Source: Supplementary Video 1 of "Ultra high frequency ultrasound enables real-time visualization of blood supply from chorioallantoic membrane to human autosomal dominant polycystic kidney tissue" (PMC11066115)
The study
The authors graft human kidney tissue with microcysts, from patients with autosomal dominant polycystic kidney disease (ADPKD), onto the chorioallantoic membrane (CAM) of living chicken embryos in the egg, and image it with ultra high frequency ultrasound to study how the graft is supplied.

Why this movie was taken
It shows one graft 12 h after engraftment. Left: B-mode ultrasound (71 MHz probe, about 30 µm resolution, no contrast agent or Doppler); grey level is echo strength. Right: the authors' 'virtual angiography', computed inside the green box as the running average of absolute differences between successive frames; it brightens where echoes change, taken as mainly blood flow, though other motion can contribute. The colours are annotations drawn by the authors, manually or semi-automatically, not dyes: cyan lines for microvessels, red areas for larger CAM vessels. The right-hand scale gives depth in mm. Clips were recorded for 6 s; no elapsed-time clock is evident, and playback speed is not stated.

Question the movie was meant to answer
Can moving blood be detected in and around the graft 12 h after engraftment, and if so, where?

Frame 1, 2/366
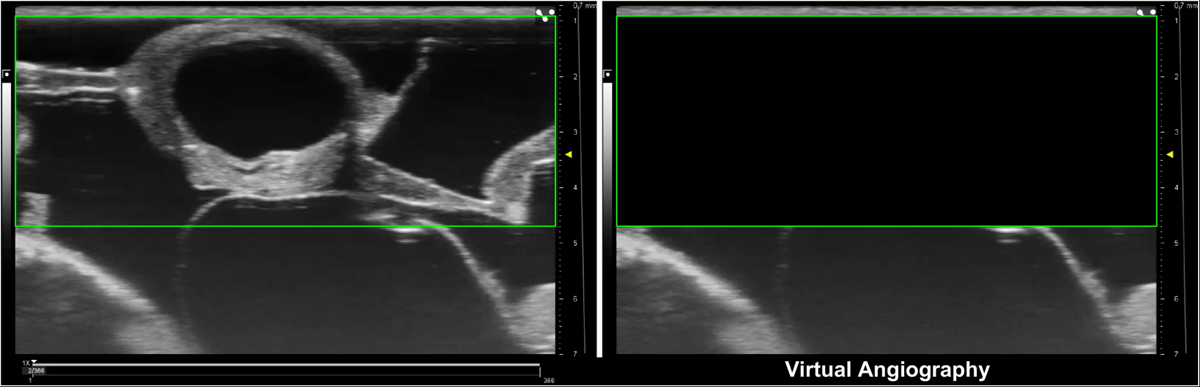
The system is a piece of human polycystic kidney living on a chick's respiratory membrane. In ADPKD, mutations in PKD1 or PKD2 disturb tubule cells, which proliferate and secrete fluid, in part through cAMP-driven chloride transport, and so form cysts. The rounded structure, with an echo-free lumen about 3 mm wide and an echogenic wall thickest at its base, is probably the graft enclosing a fluid-filled cyst. The layered sheets meeting its flanks are probably CAM; the thin membrane arching beneath could be another extraembryonic layer over fluid.

The CAM carries a dense capillary plexus, perfused by the embryonic heart, that exchanges gas through the shell. Excision cut the kidney off from its own circulation, so its cells must initially live by diffusion. Blood could return if chick vessels connect with surviving human ones (inosculation) or sprout into the tissue; in other grafts, joining existing vessels is generally faster than growing new ones. Moving blood, including echogenic nucleated chick red cells, should make echoes fluctuate along perfused vessels.

At this moment the anatomy is visible but perfusion is unknown. The angiography region is blank because frame differences have barely begun to accumulate, so its darkness does not mean the graft is bloodless.

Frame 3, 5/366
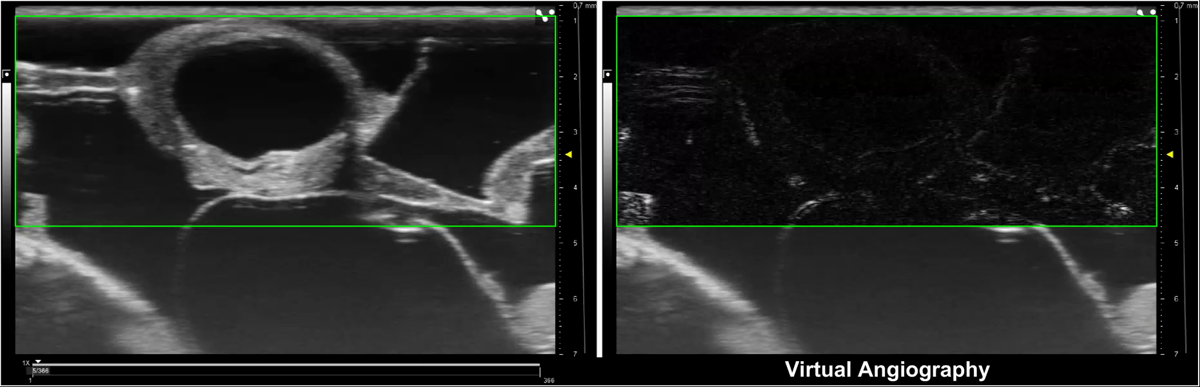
The preparation is already in motion, but over these few frames, about 50 ms if 366 frames span the 6 s clip, blood cannot yet be separated from tissue displacement. That is only a fraction of a chick embryo's heartbeat. A compact echogenic patch deep beside the graft fluctuates most strongly and throughout its area, as moving red cells in a larger CAM vessel would, although shifting tissue could do the same.

The layered sheet joining the graft and the arching membrane beneath it instead give paired thin lines along their surfaces, which fits membranes being nudged, perhaps by the embryo's pulse or movement. The graft's outer flank carries a beaded streak, with a small active cluster near its base; these could be vessels at the host–graft border or a moving tissue edge. The lumen stays nearly silent, consistent with cyst fluid containing few scatterers. Convincing perfusion within the graft wall is not yet evident.

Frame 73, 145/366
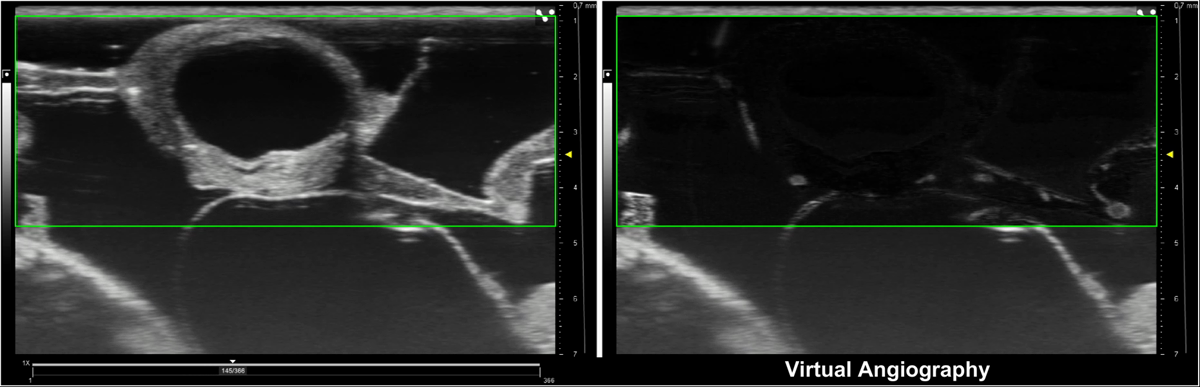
Blood is probably flowing steadily at the graft's margins, because several small sources keep fluctuating over about 2.3 s (if 366 frames span 6 s). The host's heartbeat is probably visible too: the deep mass, its projection and the arching membrane rock together about 3.5 times a second, or 210 a minute, plausible where in-ovo echocardiography required at least 160 (PMC10188421). Tissue pulsation must therefore be excluded.

The flank band and the spots at both corners of the graft base pass that test. Their fine echo pattern is largely replaced within about 0.03 s, as streaming red cells would replace it, whereas the graft wall and central base keep theirs. A spot at the CAM sheet's attachment and others along the sheet fit vessels cut across or obliquely, the attachment spot less cleanly. The deep lateral patch instead returns to the same pattern on every beat, so it is moving tissue rather than the vessel I first proposed.

Two scatterers, probably debris, sink past the graft; the first one's trail has faded but the second's is still bright, so the map remembers passing motion. The lumen and most of the wall remain quiet. At 12 h, host vessels or early inosculation seem likelier than new sprouts, but vessel origin is unresolved.

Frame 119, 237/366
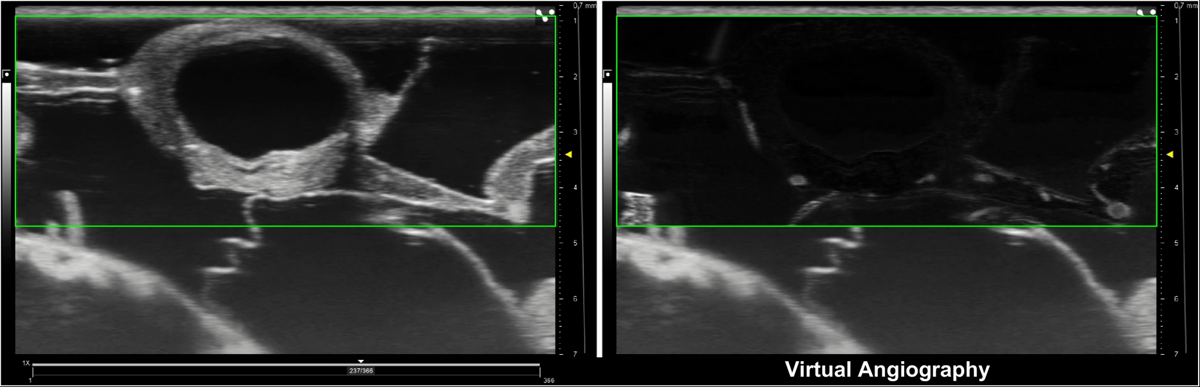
The embryo beneath the graft has probably just moved, and the moving tissue has not dragged the graft's vessels with it. After about a second of near-stillness (if 366 frames span 6 s), the deep echogenic mass, probably the embryo's body, shifts and changes profile within a few tenths of a second. Its upright projection swings roughly half a millimetre or more toward the graft, and the arching membrane then buckles into folds. Muscle-driven movement would act this fast. If the membrane is amnion, its own smooth muscle could contribute, but the body moved first, so slackening by displaced tissue or fluid seems likelier.

The graft barely moves, and its flank band and basal spots keep their places, strengthening the case for blood flow at its margins. A faint outline along the cyst floor is better explained by slight jostling than by perfusion. The deep lateral patch belongs to the moving mass, further weakening the vessel reading; its signal lingers where the tissue was because the average lags.

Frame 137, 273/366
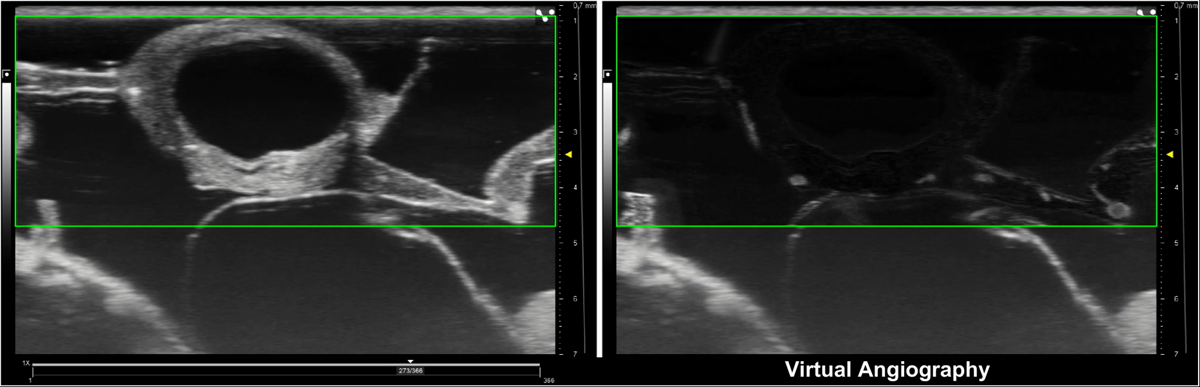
The embryo lifts further and then drops back, and the deep membrane passes from slack folds back to a taut arch. The body wall first rises about 0.3 mm toward the graft and sags by about 0.1 mm over roughly 0.3 s (if 366 frames span 6 s). It then falls 0.4–0.5 mm, past its level at the start of this stretch, as muscle contraction and release would allow. Meanwhile the membrane's zigzag relaxes into one S-shaped loop, then unfurls in about 0.1 s as the body withdraws. Such abrupt straightening suggests passive re-tensioning by receding tissue and returning fluid; amniotic smooth muscle usually contracts more slowly, though it could contribute.

The graft and its CAM attachments stay almost still, so the fluid and slack membrane probably absorb the movement. Its flank band and basal spots neither shift nor flare with the movement, again favouring marginal blood flow, while a new faint arc below the base marks the moving membrane, not a vessel. Perfusion deep in the wall remains undemonstrated.

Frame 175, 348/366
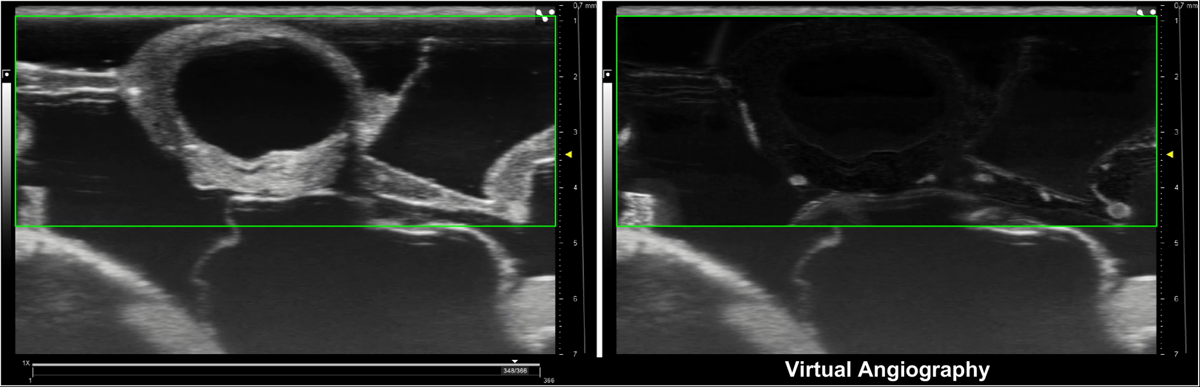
The embryo goes on moving: its body swings through another cycle, so the motion looks repetitive rather than a single twitch. Over about 0.6 s (if 366 frames span 6 s) its projection tips toward the graft twice, by up to 0.4 mm, while the body wall sinks about 0.2 mm and the deep membrane stretches flatter and straighter. Over the next 0.6 s the projection swings back upright and the wall climbs to roughly 0.25 mm above where it began. A second echogenic mass at the membrane's far end rises as well, starting before the body wall does. The membrane goes slack again, its far limb bowing first and its near limb folding into an S only in the last 0.2 s. Slack again accompanies the rising masses, supporting passive coupling through fluid. Spontaneous spinal motor activity drives such movements in chick embryos, but amniotic contraction rocking the embryo remains possible.

The graft stays in place, and its flank band and basal spots persist through this second disturbance, as steady marginal flow would. The faint doubled arcs below the base trace the moving membrane. No vessel signal appears deep in the wall or cyst, though slow capillary flow could escape detection.

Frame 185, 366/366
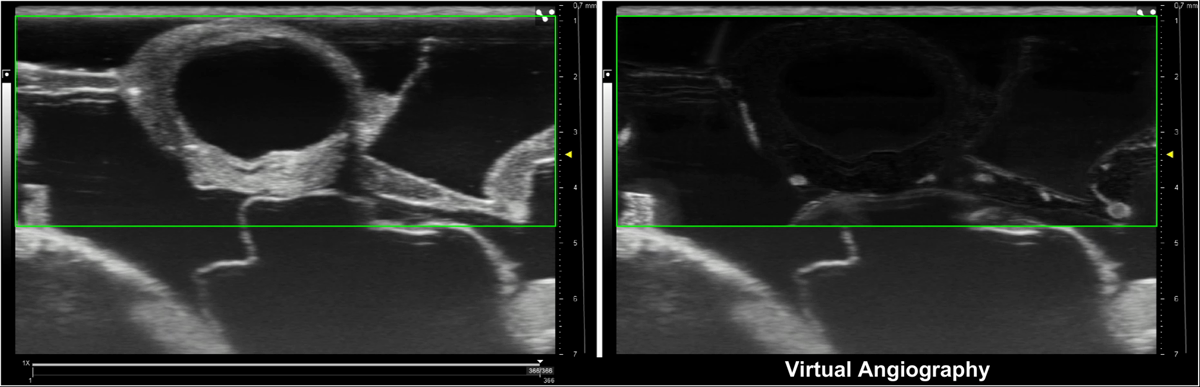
The deep membrane goes on crumpling although the embryo's visible body wall hardly moves. Over about 0.3 s (if 366 frames span 6 s) its soft S sharpens into an angular zigzag: the upper bend drops about 0.4 mm and moves inward as far, slowing at the end, while the lower bend and far limb stay nearly fixed. Fluid still settling, or body parts moving out of plane, could deliver this extra slack. The mismatch slightly weakens my simple coupling to the visible body wall and leaves amniotic contraction possible.

The graft remains still, and its flank band, basal spots and spots along the CAM sheet persist. Persistence on the map alone would be weak evidence, because the average behaves as if it spans the whole clip so far. But in the echo image itself these sites fluctuate about as strongly now as in the quiet opening, so blood is probably still flowing there. A disc about 0.4 mm wide at the sheet's far end fits a larger CAM vessel in cross-section.

At 12 h, the movie thus supports flow around the graft's margins and in adjoining CAM, but not deep within the wall or cyst. It cannot distinguish host vessels from inosculated human ones.

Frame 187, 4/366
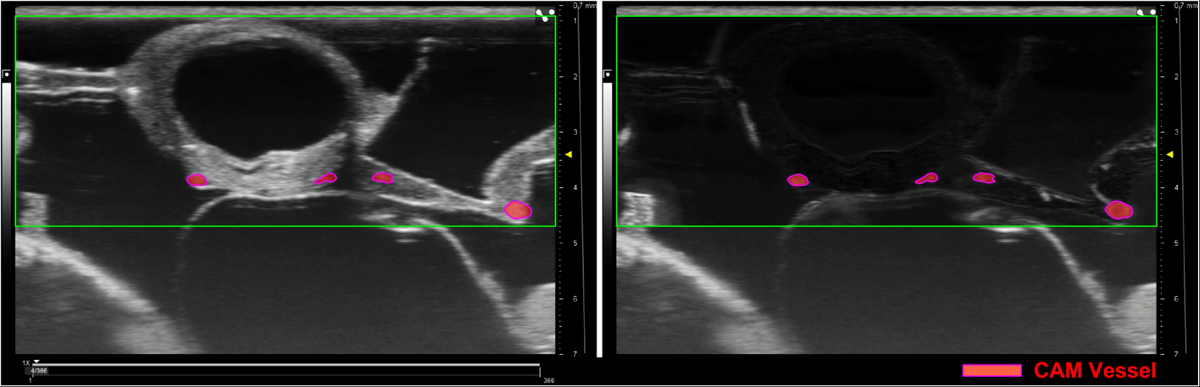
The membrane has not re-tensed here: the clip has restarted, so its return from zigzag to arch is a replay, not physiology. The angiography map carries over, so this is no new evidence of flow.

What is new is the authors' identification of four persistent sources as larger CAM vessels: one at each lower corner of the graft base, one where the CAM sheet attaches, and the disc at the sheet's far end. They span roughly 0.2–0.5 mm, too large to have formed in 12 h, so they are probably pre-existing embryonic arteries or veins lying under or beside the graft. Their interiors looked as echogenic as nearby tissue, perhaps because densely packed nucleated red cells scatter strongly, so motion reveals them better than anatomy.

If the labels are right, the echogenic base I called cyst wall probably includes host CAM. The flank band is unmarked, perhaps being a smaller vessel, and so is the deep lateral patch, consistent with moving tissue.

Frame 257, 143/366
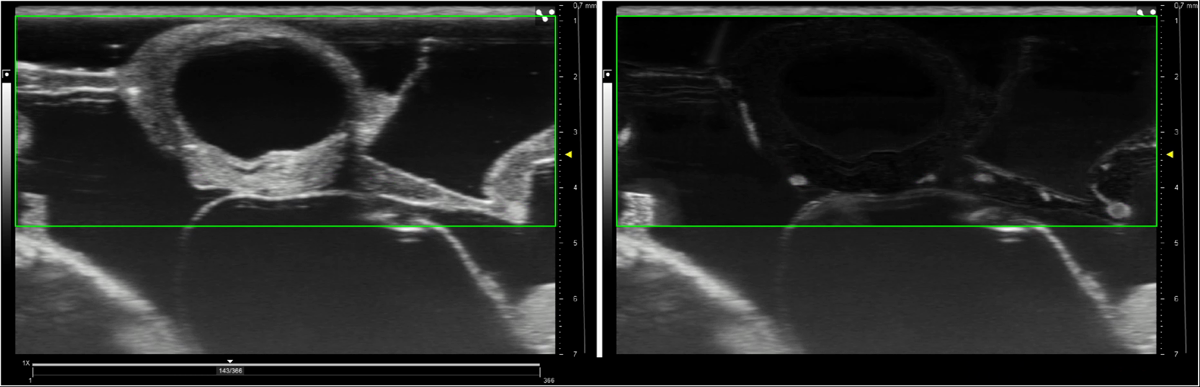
The host tissue does nothing new here: this is the clip's quiet early stretch replayed, with the graft, CAM sheets and deep membrane almost still apart from the small heartbeat-like rocking. The authors' outlines come and go, and each uncovered site holds the same compact source as before. These four persistent sources are therefore not created by the outlines, though the angiography map is now frozen: the arcs left by the moving membrane do not fade over about 2.3 s (if 366 frames span 6 s), as the debris trail once did. Persistence during this replay is thus not a second test of flow.

The labelled vessels lie at the graft's base and in adjoining CAM. In tissues generally, oxygen diffuses only about 0.1–0.2 mm from a perfused vessel, so much of the roughly 0.75 mm thick base could be hypoxic unless finer vessels reach it. The flank band and a small streak midway along the CAM sheet remain unlabelled, and are probably candidate smaller vessels. So does a rounded echogenic spot cut off by the edge of the view, beyond the graft's flank; it fluctuates as quickly as the labelled sites, so it could be another larger host vessel.

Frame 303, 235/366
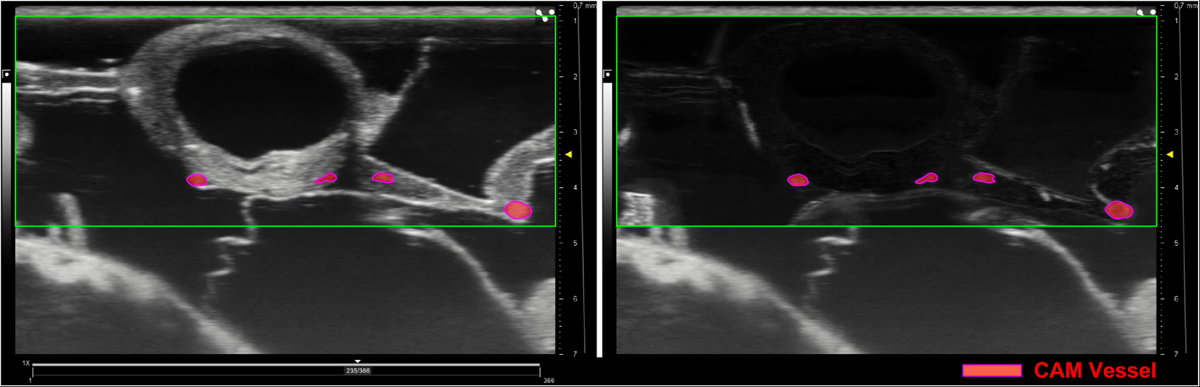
The likely supply route is now clearer: the authors trace microvessels along the CAM on both sides of the graft and label the flank band as one too. The flank segment, about 0.9 mm long, lies just inside the graft's outer edge, in line with the CAM trace but separated from it by a few tenths of a millimetre. A single vessel leaving the imaging plane could explain that gap, as could two unconnected ones.

The CAM traces follow the sheets' upper surfaces, where the chorionic capillary plexus normally lies, so my early reading of the surface lines as merely nudged membranes was probably too narrow. Edge motion could still contribute. The streak midway along the sheet is drawn as a short branch.

If the flank label is right, blood reaches the graft's rim, though no vessel is marked deeper. Host ingrowth, inosculation and overlying CAM remain possible. The embryo's shift and membrane folding are replayed.

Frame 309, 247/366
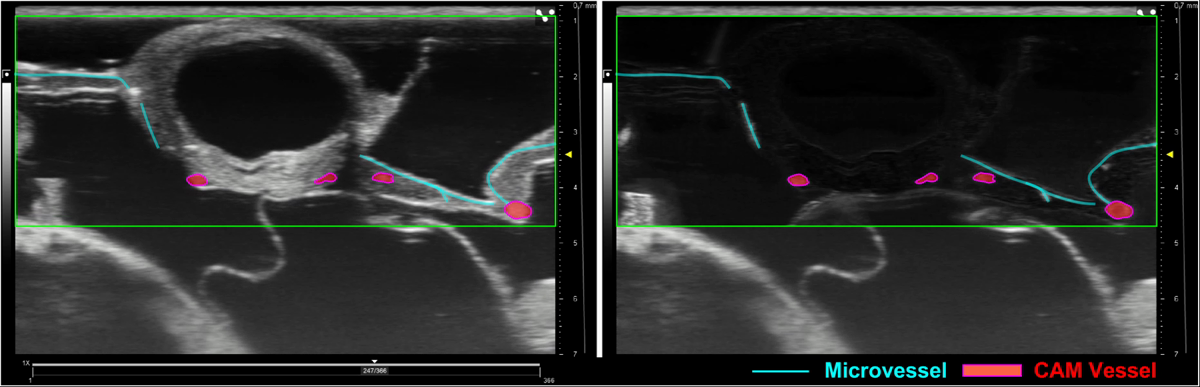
The host blood supply shows nothing new, because this is the embryo's earlier movement replayed. The projection on its body rises about 0.25 mm in roughly 0.2 s (if 366 frames span 6 s), broadening at its tip, so the body probably also rotates through the imaging plane. Meanwhile the deep membrane's sharp folds merge into one loop while the body is still rising. Slack is probably being redistributed by moving fluid before the later re-tensing. The graft and its CAM attachments stay still.

The angiography map ignores this motion, confirming that it is no longer being updated.

With the microvessel lines briefly hidden, the signals beneath them prove uneven: the flank band and the branched streak on the CAM sheet stand out, whereas the opposite sheet and the rounded CAM fold carry fainter surface outlines. The opposite sheet is still informative: in the clip's quiet stretch its upper surface fluctuates more than twice as strongly as its equally echogenic lower surface, which favours a perfused capillary bed over simple edge motion. Some edge motion probably contributes, so the flank remains the stronger evidence for blood reaching the graft's rim.

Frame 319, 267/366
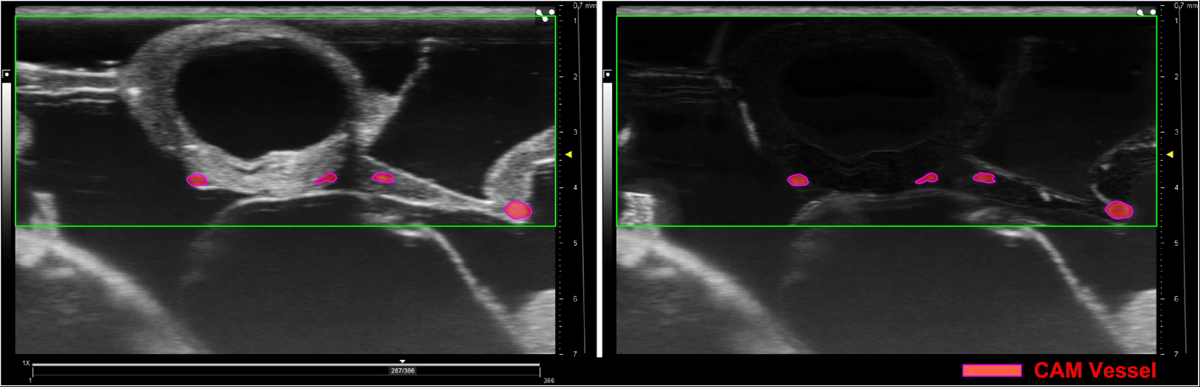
The embryo's movement is replayed again, and it starts to retreat before the deep membrane opens. Over about 0.2 s (if 366 frames span 6 s) the body wall sags 0.1–0.15 mm, while the second echogenic mass at the membrane's far end starts to sink. The wall then drops a further 0.25–0.3 mm in about 0.1 s, as muscle releasing a held posture would do. The membrane's loop opens, and its limb nearest the body fades, as that slow sag passes into the fast drop; it then straightens into an arch while the body falls. The whole unfurling therefore fits tissue withdrawing at both ends of the membrane, the first part slowly and the final snap quickly. Returning fluid, tissue moving out of plane or amniotic tension could still contribute.

The graft and CAM stay still. With the microvessel lines hidden again, the flank shows no distinct tube in the ordinary echo image, only a band in the frozen motion map. A fine vessel filled with echogenic blood would fit, but its identity rests on motion alone.

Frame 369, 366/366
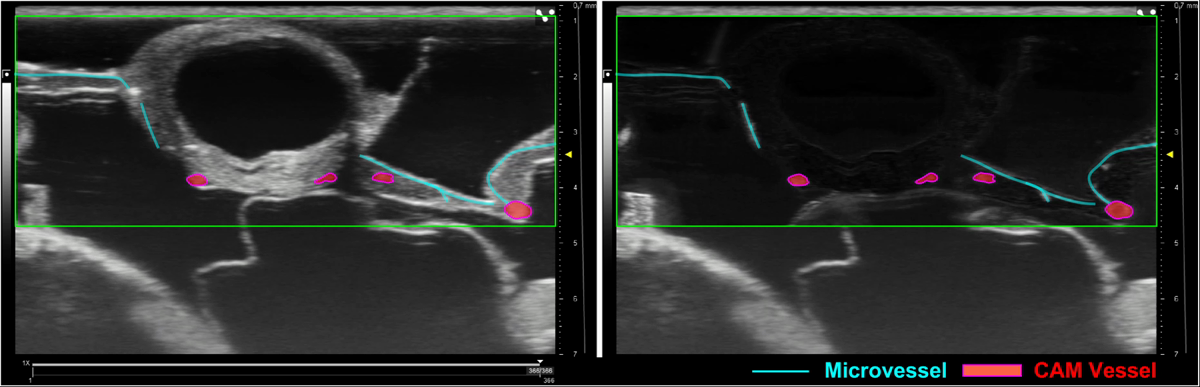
The host supplies no new evidence of flow here: this is the second body movement replayed, and the motion map stays frozen. The embryo's projection again tips toward the graft and swings upright as the body wall rises. The deep membrane's far limb bows before its near limb folds into a zigzag. A deeper echogenic flank of the body also expands into view beneath the wall, so the body probably rolls through the imaging plane as well as lifting. That could supply the late slack that the visible wall's small movement did not explain, making the mismatch weaker evidence for amniotic contraction.

The graft stays still. Taken with the authors' tracings, the likely supply at 12 h is larger CAM vessels at the base, CAM microvessels on both sides and one segment inside the rim of one flank. That segment stops roughly 0.7 mm short of the nearest basal vessel, so no continuous path is shown. Deep wall and cyst remain unmarked, and host versus human vessel origin unresolved.

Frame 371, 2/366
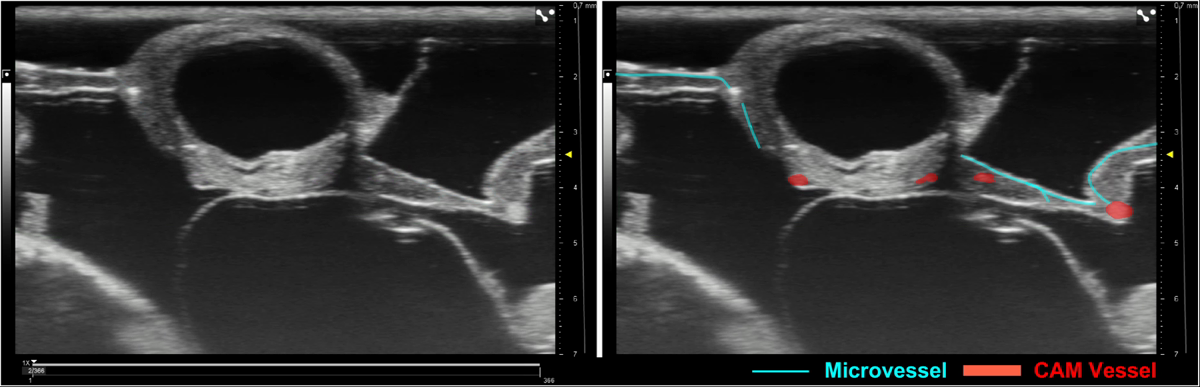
The embryo and membrane show no new physiology: the deep membrane's jump from zigzag to arch is another restart of the clip. The motion map is gone, so the tracings now lie directly on anatomy and add location, not evidence of flow.

The vessel marked where the CAM sheet meets the graft lies between the sheet's two bright surfaces, with the microvessel trace along the upper one. This fits normal CAM, in which larger arteries and veins run in the mesoderm and the capillary plexus lies near the chorionic surface. The two basal vessels sit about 0.15–0.3 mm above the echogenic base's lower edge and roughly 2.3 mm apart. If they are CAM vessels, the base's lowest layer is probably host mesoderm, although no clear host–graft boundary appears.

The unmarked echo image shows no echo-free lumens at these sites. The central base and cyst wall, apart from the flank segment, carry no marked vessels, so they may still depend on diffusion or undetected capillaries.

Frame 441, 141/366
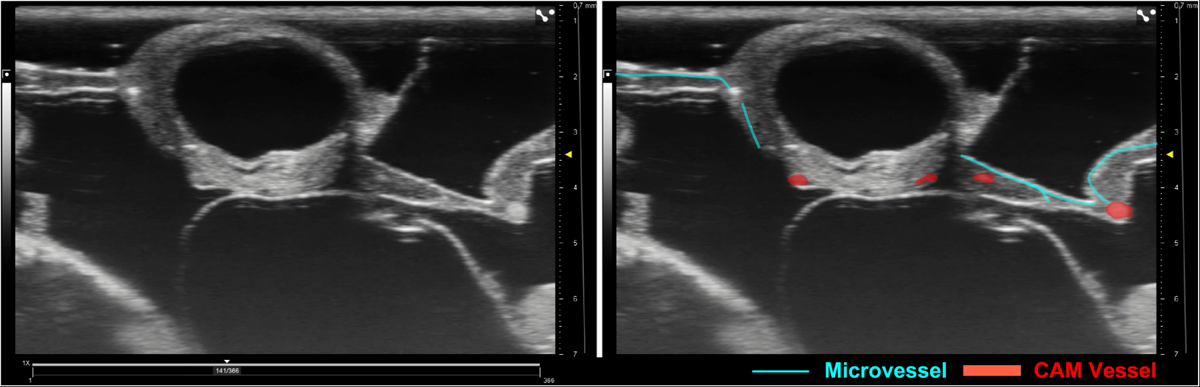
The embryo's heartbeat is probably visible here as rhythmic tissue motion, although this is the clip's quiet early stretch replayed, about 2.3 s if 366 frames span 6 s. The body wall wavers by about 0.04 mm, the projection sways by nearly 0.1 mm and the deep membrane's far limb by about 0.06 mm, all about 3.5 times a second, or 210 a minute. That rate is plausible for a chick heart (in-ovo echocardiography required at least 160; PMC10188421), and so also supports the assumed 6 s. The pulse fades toward the graft, whose side wall moves far less than a hundredth of a millimetre.

The graft and CAM stay in register with the fixed tracings, so each label keeps pointing to the same tissue. None of the four labelled CAM vessels visibly changes calibre. The echo of the one at the sheet's attachment does fluctuate at about the same rate, which could be pulsatile flow or rocking of the sheet around it, so this does not separate arteries from veins. With no motion map shown, this stretch adds little on where blood flows, and supply to the deep wall remains undemonstrated.

